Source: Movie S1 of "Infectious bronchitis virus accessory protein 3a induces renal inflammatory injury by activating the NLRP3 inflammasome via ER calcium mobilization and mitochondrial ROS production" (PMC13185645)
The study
The authors ask how infectious bronchitis virus, a chicken coronavirus, and its accessory protein 3a affect calcium handling and inflammatory signalling in host cells.

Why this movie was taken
It is part of testing a calcium probe before using it with the viral protein. BHK cells (BHK-21, hamster kidney line) were transfected with a plasmid for G-CEPIA1er, a calcium sensor targeted to the endoplasmic reticulum (green, brighter when calcium there is higher). The caption names no drug, so this appears to be the untreated control; companion movies show the sensor with 1 µM thapsigargin, which blocks the pump that refills the reticulum with calcium, and EGFP-expressing cells with and without it. No virus or 3a is mentioned for this movie. Single panel, live confocal imaging 24 h after transfection, 100× oil objective, laser at 10–20% of maximum. The printed clock runs from 0 to about 17 min 11 s (read as h:min:s); the companion movies are listed as 333.4 s, so the true duration is uncertain. No scale bar is visible.

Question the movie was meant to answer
How does the sensor's green signal behave over time in cells with no drug added?

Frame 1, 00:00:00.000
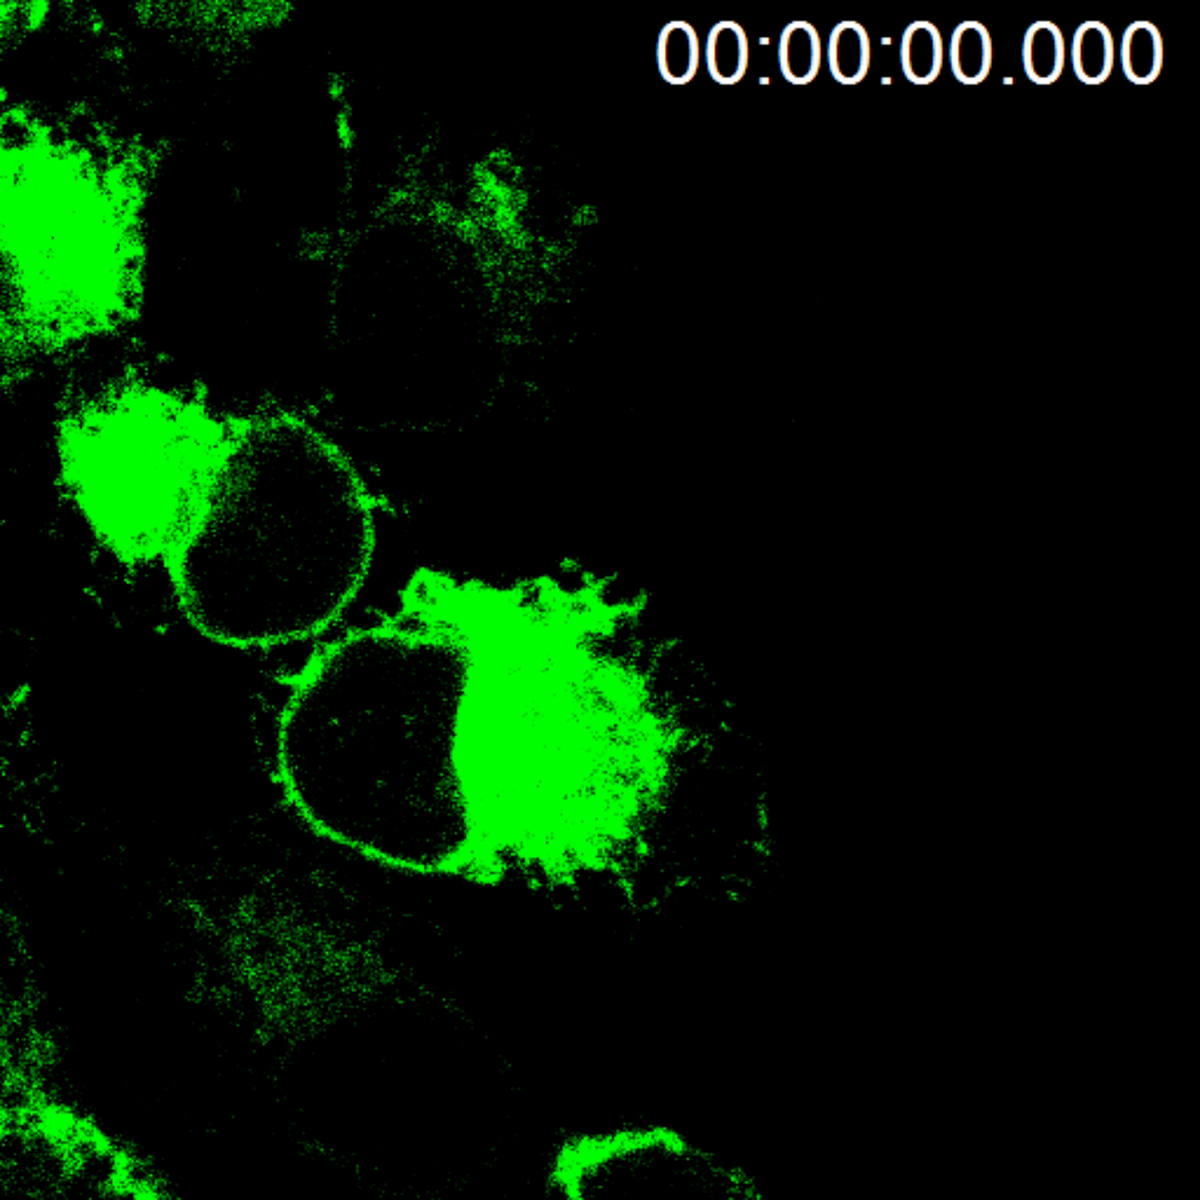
These BHK cells carry a calcium sensor inside their endoplasmic reticulum (ER), the main internal calcium store. In cells generally, SERCA pumps drive calcium into the ER lumen while leak pathways and release channels let it out, so the resting level is a balance of continuous fluxes. G-CEPIA1er binds calcium weakly (Kd about 672 µM; PMC10046164), which suits a full store at hundreds of micromolar, and it dims if the store empties. With apparently no drug here, SERCA should keep working, and the recording tests whether the signal holds steady by itself, the baseline against which thapsigargin would be judged.

At the start the stores look calcium-loaded: two central cells show intense sensor signal in ER packed against one side of the nucleus, with a thin rim around it, and a third cell cut by the edge of the field beside the smaller one is just as bright. The rim is the nuclear envelope, whose lumen is continuous with the ER, while the nuclear interior is nearly dark, so the sensor appears correctly confined. Other neighbours are far dimmer, probably because they took up less plasmid or lie partly out of focus; a single-wavelength sensor cannot separate expression from calcium. The dense ER is saturated, which could hide modest changes, whereas the dimmest cells sit near the display's black level, which exaggerates any loss, so the envelopes should be the fairest places to watch.

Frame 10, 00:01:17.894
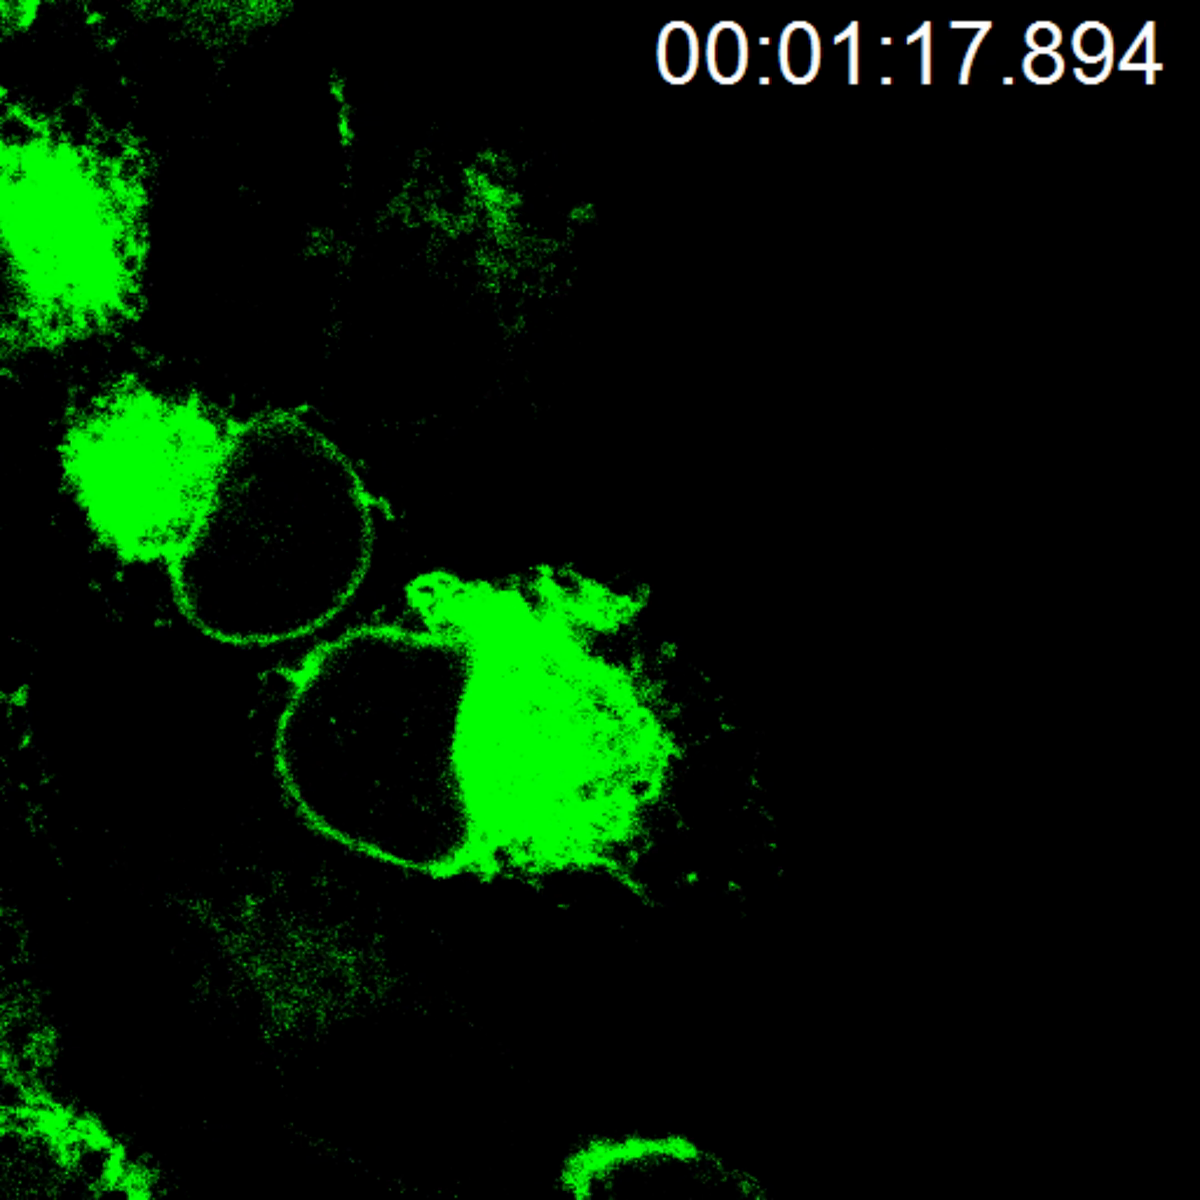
The stores remain largely loaded over this first 78 s. The dense ER of both central cells is still saturated and both nuclear envelopes remain continuous, so there is no abrupt release of calcium. The more sensitive places do weaken gradually, however: the envelope of the smaller central cell looks thinner, and the sparse ER of the dim neighbours loses part of its faint signal. With SERCA presumably running, mild photobleaching under repeated scanning is the simplest explanation. A small focus drift or slight net calcium loss could look the same, and one wavelength cannot separate them.

The ER itself is moving. In the larger cell, the ragged edge of the mass rearranges, small dark gaps open near its outer margin, and a thin strand stands out on the side away from the other bright cell. This is probably ordinary remodelling of ER tubules and sheets, with the gaps perhaps being organelles or vacuoles that exclude the sensor, so local changes there need not mean calcium changes.

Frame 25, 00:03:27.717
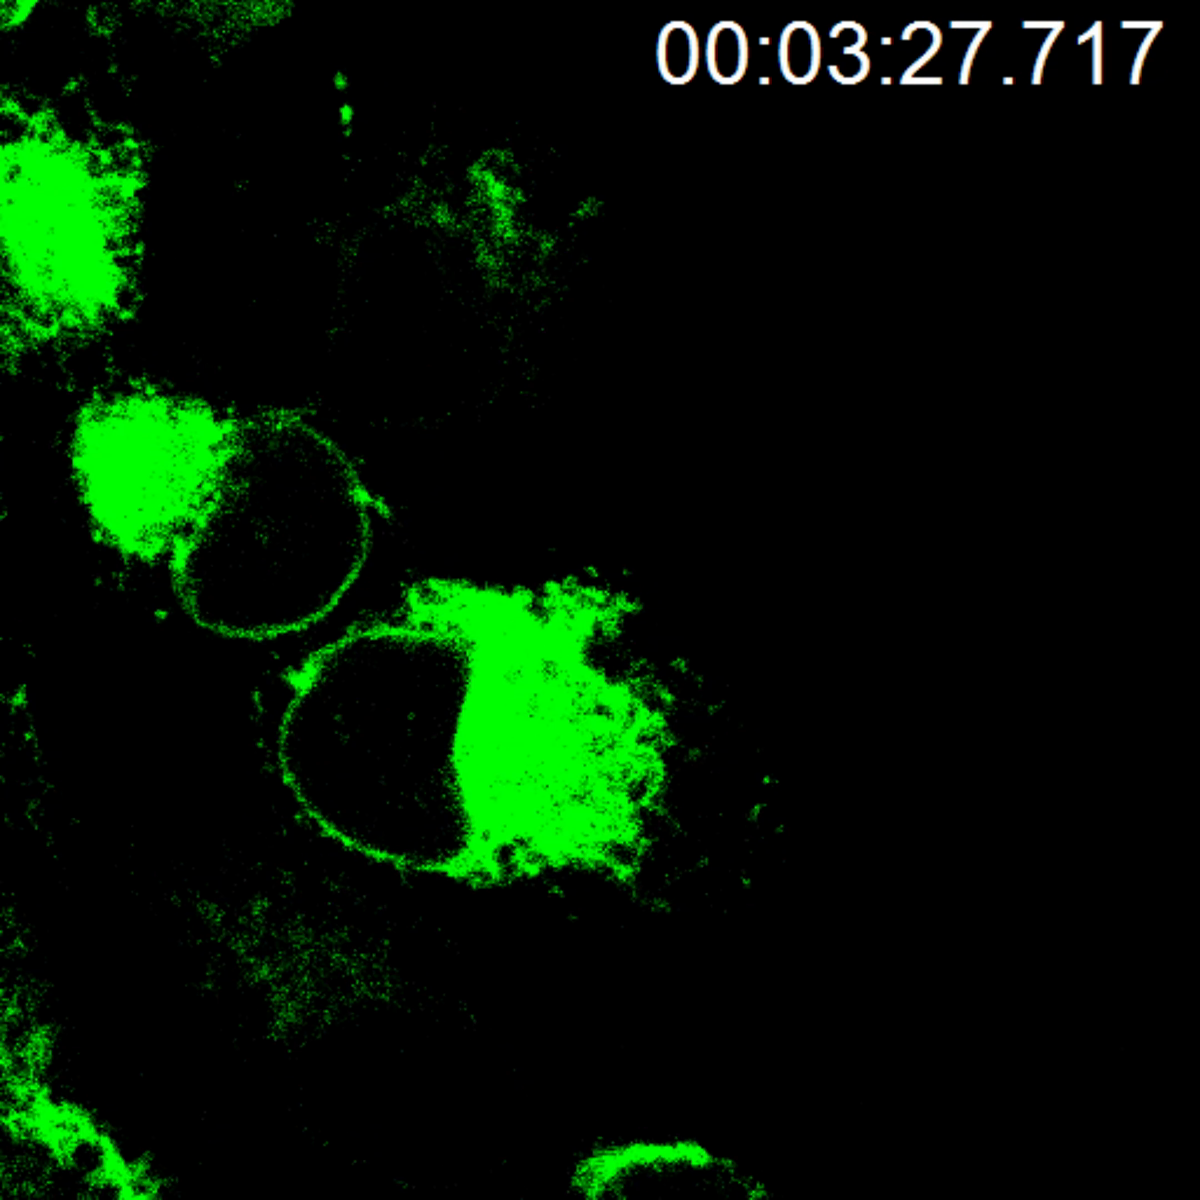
The ER stores show no abrupt emptying over these further 130 s: the dense ER of both central cells stays saturated, with no sudden drop or transient dip. In many cell types, blocking SERCA unmasks a leak that drains the ER within minutes, so the persistent signal fits working pumps, although saturation could hide a partial loss in the core.

The slow weakening continues at the margins. The smaller cell's nuclear envelope becomes grainy, especially along its upper arc, while its lower arc stays clearer. Because the envelope lumen is continuous, a calcium fall should affect both arcs similarly, so this unevenness points to slight tilt or focus drift on top of probable bleaching.

ER remodelling also continues. The larger cell's thin strand is lost early, having retracted or left the focal plane, and its outer ER opens into a more porous network. The smaller cell's ER mass draws slightly inward toward the nucleus, probably through small shape changes.

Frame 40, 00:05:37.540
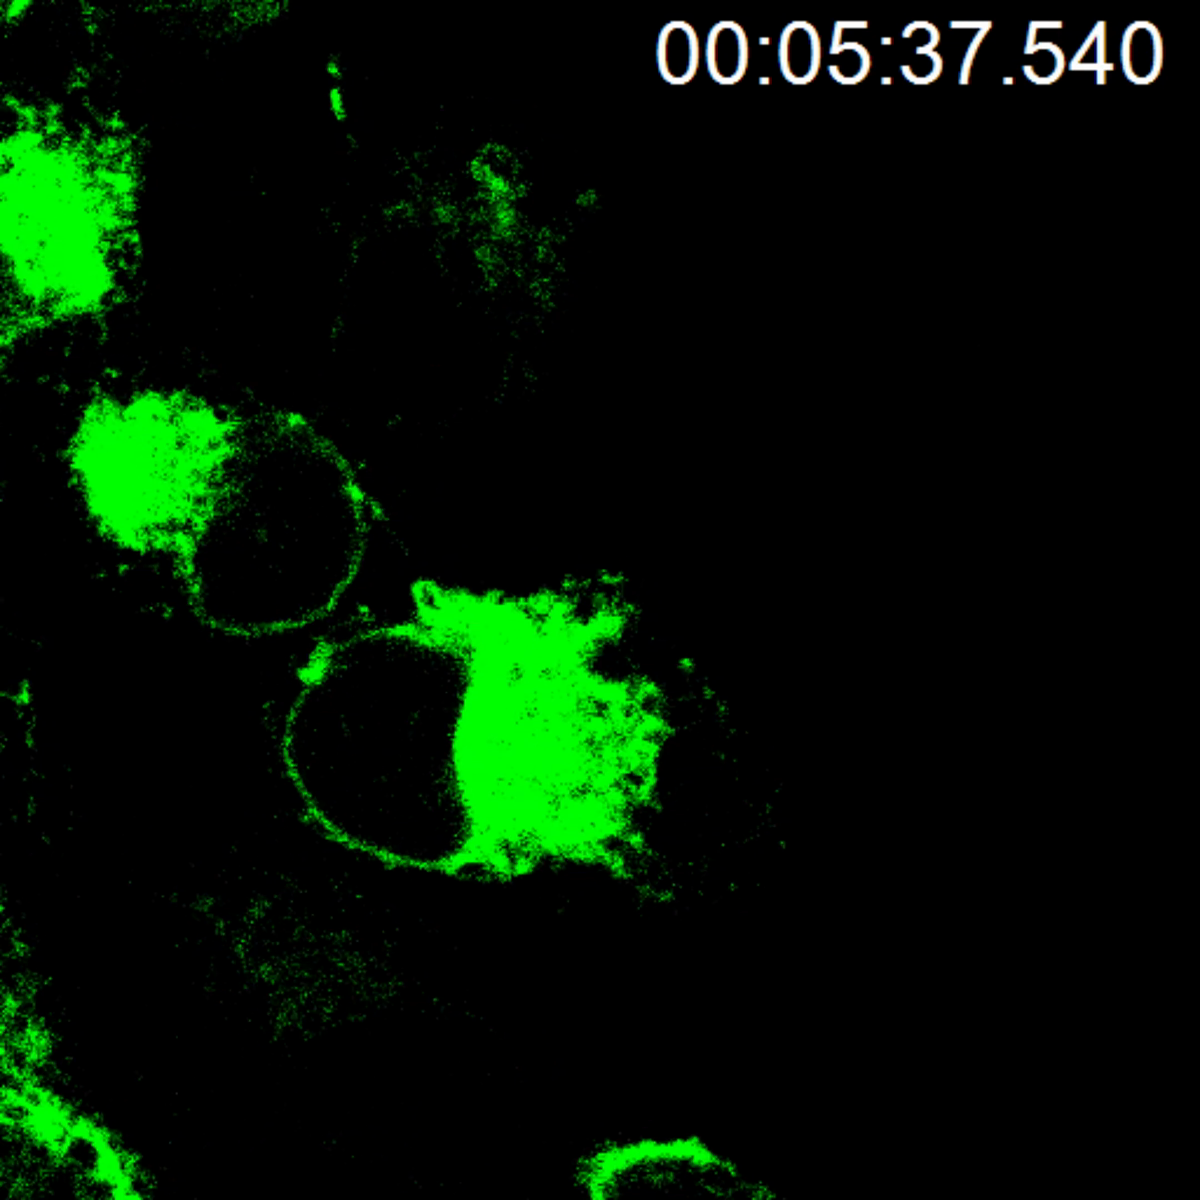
The stores stay mostly loaded over these 130 s, with no sudden release, but the slow loss of sensor signal now reaches further. In the smaller cell, the lower arc of the nuclear envelope, previously the clearer part, thins and becomes grainy, and the dense ER beside the nucleus begins to speckle as it comes off saturation. The larger cell's envelope thins too, most along the arc facing the smaller cell, and the two sparse neighbours fade further. The loss is not shared by every cell, however: the ER of a neighbour at the far edge, below the smaller cell, grows brighter and a cell at the bottom edge holds steady. Bleaching alone cannot brighten ER, so small changes of focus or ER position probably add to any bleaching; a slow calcium loss in some cells remains possible.

Both central nuclei shrink in outline. The larger one narrows by about 4% as its far side draws inward and its ER side stays put, and the smaller one's far side also moves in. A focal plane sliding away from the widest part of the nuclei would do this and blur the envelopes as well; a real change of nuclear shape is the alternative.

The ER keeps remodelling in the larger cell: a small loop forms at the corner of the mass nearest the smaller cell, and sensor-filled ER on the opposite shoulder of its envelope gathers into a compact patch. Such local brightening probably reflects membrane rearrangement rather than calcium uptake.

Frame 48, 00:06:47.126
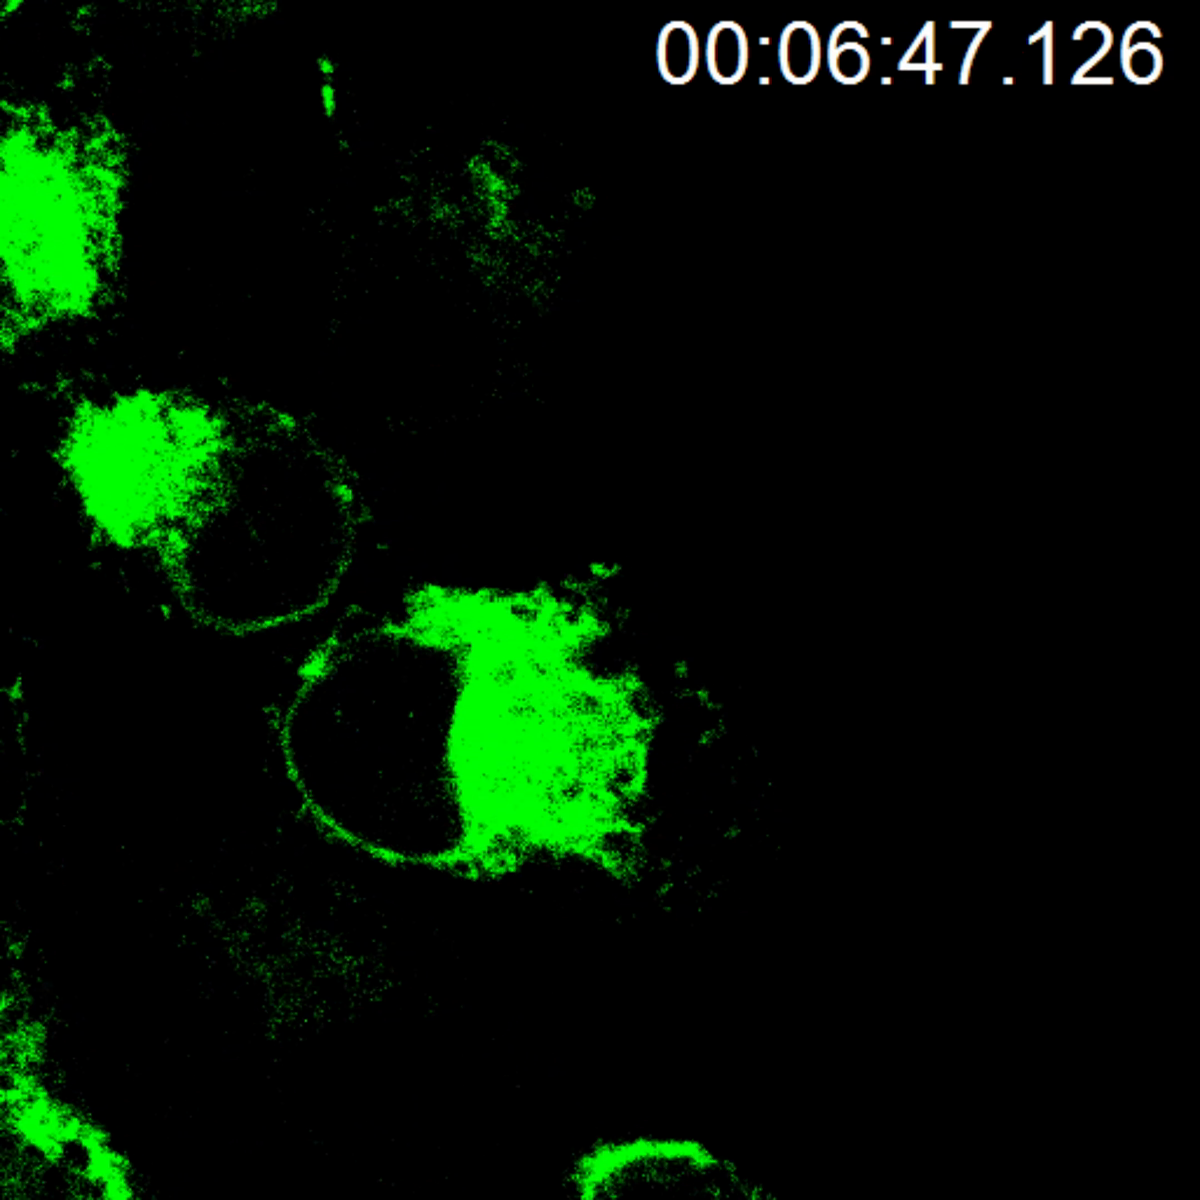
The ER stores still release no calcium abruptly over these 70 s, but the sensor fades faster than before: the field loses about as much signal as in the previous 130 s, and the loss reaches the interior of the larger cell's dense ER. Its formerly solid core develops more dim speckles, and the outer ER beyond it dims most. The decline is gradual, with no step or transient. Steady bleaching should slow rather than quicken, and the whole field slips slightly sideways between the last two frames, so a movement of stage or focus probably contributes; a slow net leak could look similar, although the cell at the bottom edge hardly changes.

The smaller cell's envelope breaks into faint grains along the side away from its ER mass, while its lower arc remains traceable. The larger envelope also weakens near the compact patch but stays clear on the opposite arc. Such unevenness within a continuous lumen again favours a focus or shape contribution over calcium loss alone.

ER remodelling continues: the larger cell's small loop closes within about half a minute, the patch becomes looser and dimmer, and a short piece of ER at the outer margin loses its visible connection to the mass, perhaps only because the link left the focal plane.

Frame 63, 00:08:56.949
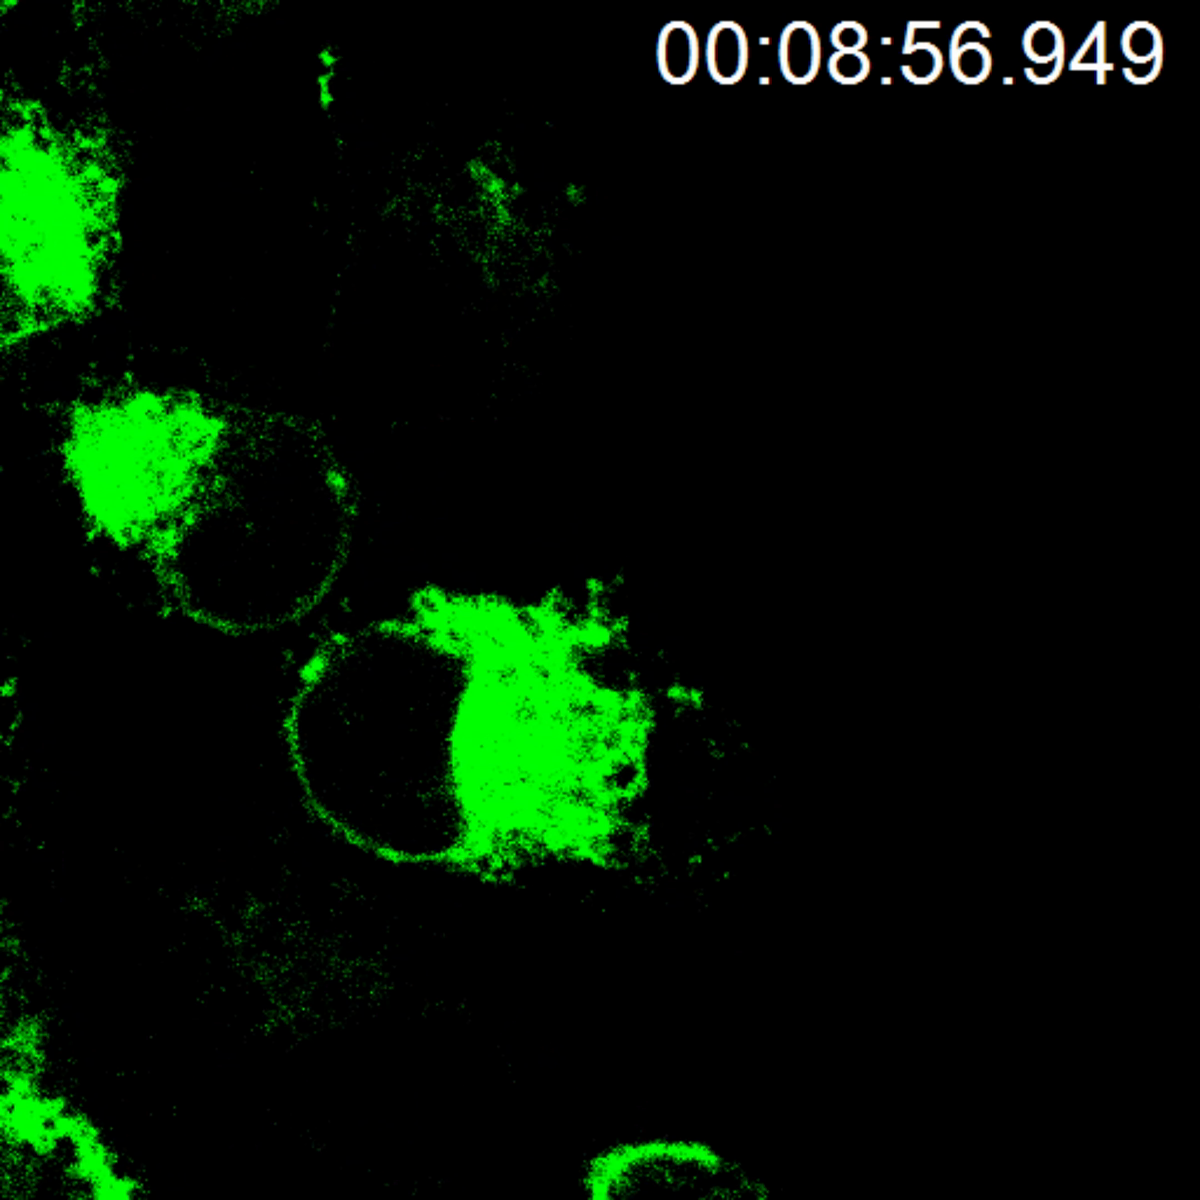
The ER stores again show no sudden emptying over these 130 s, and the fade largely levels off. After about 7.5 min the larger cell's core, the smaller cell's ER mass and the bright cell at the field edge hold nearly constant, and the larger core's speckling does not spread. A calcium leak or bleaching strong enough to explain the preceding loss should have continued, so this plateau suggests that much of the earlier drop came from a shift of focus or stage. The smaller cell's envelope is the exception: its lower arc turns fainter and grainier, while its nucleus draws in a little from the far side. A slow leak in one cell remains possible, but a cut further from the nucleus's widest part would look the same.

In the larger cell, the outer ER wraps a round, sensor-free gap already present at its margin, making a distinct ring within about half a minute that is still there, thick-walled, at the end of the interval. Such persistence supports an organelle or vacuole excluding the ER, rather than a patch of low calcium. The corner loop also reopens within about 20 s and stays open, showing continued membrane remodelling while the stores stay loaded. The larger nucleus keeps narrowing slowly from its far side.

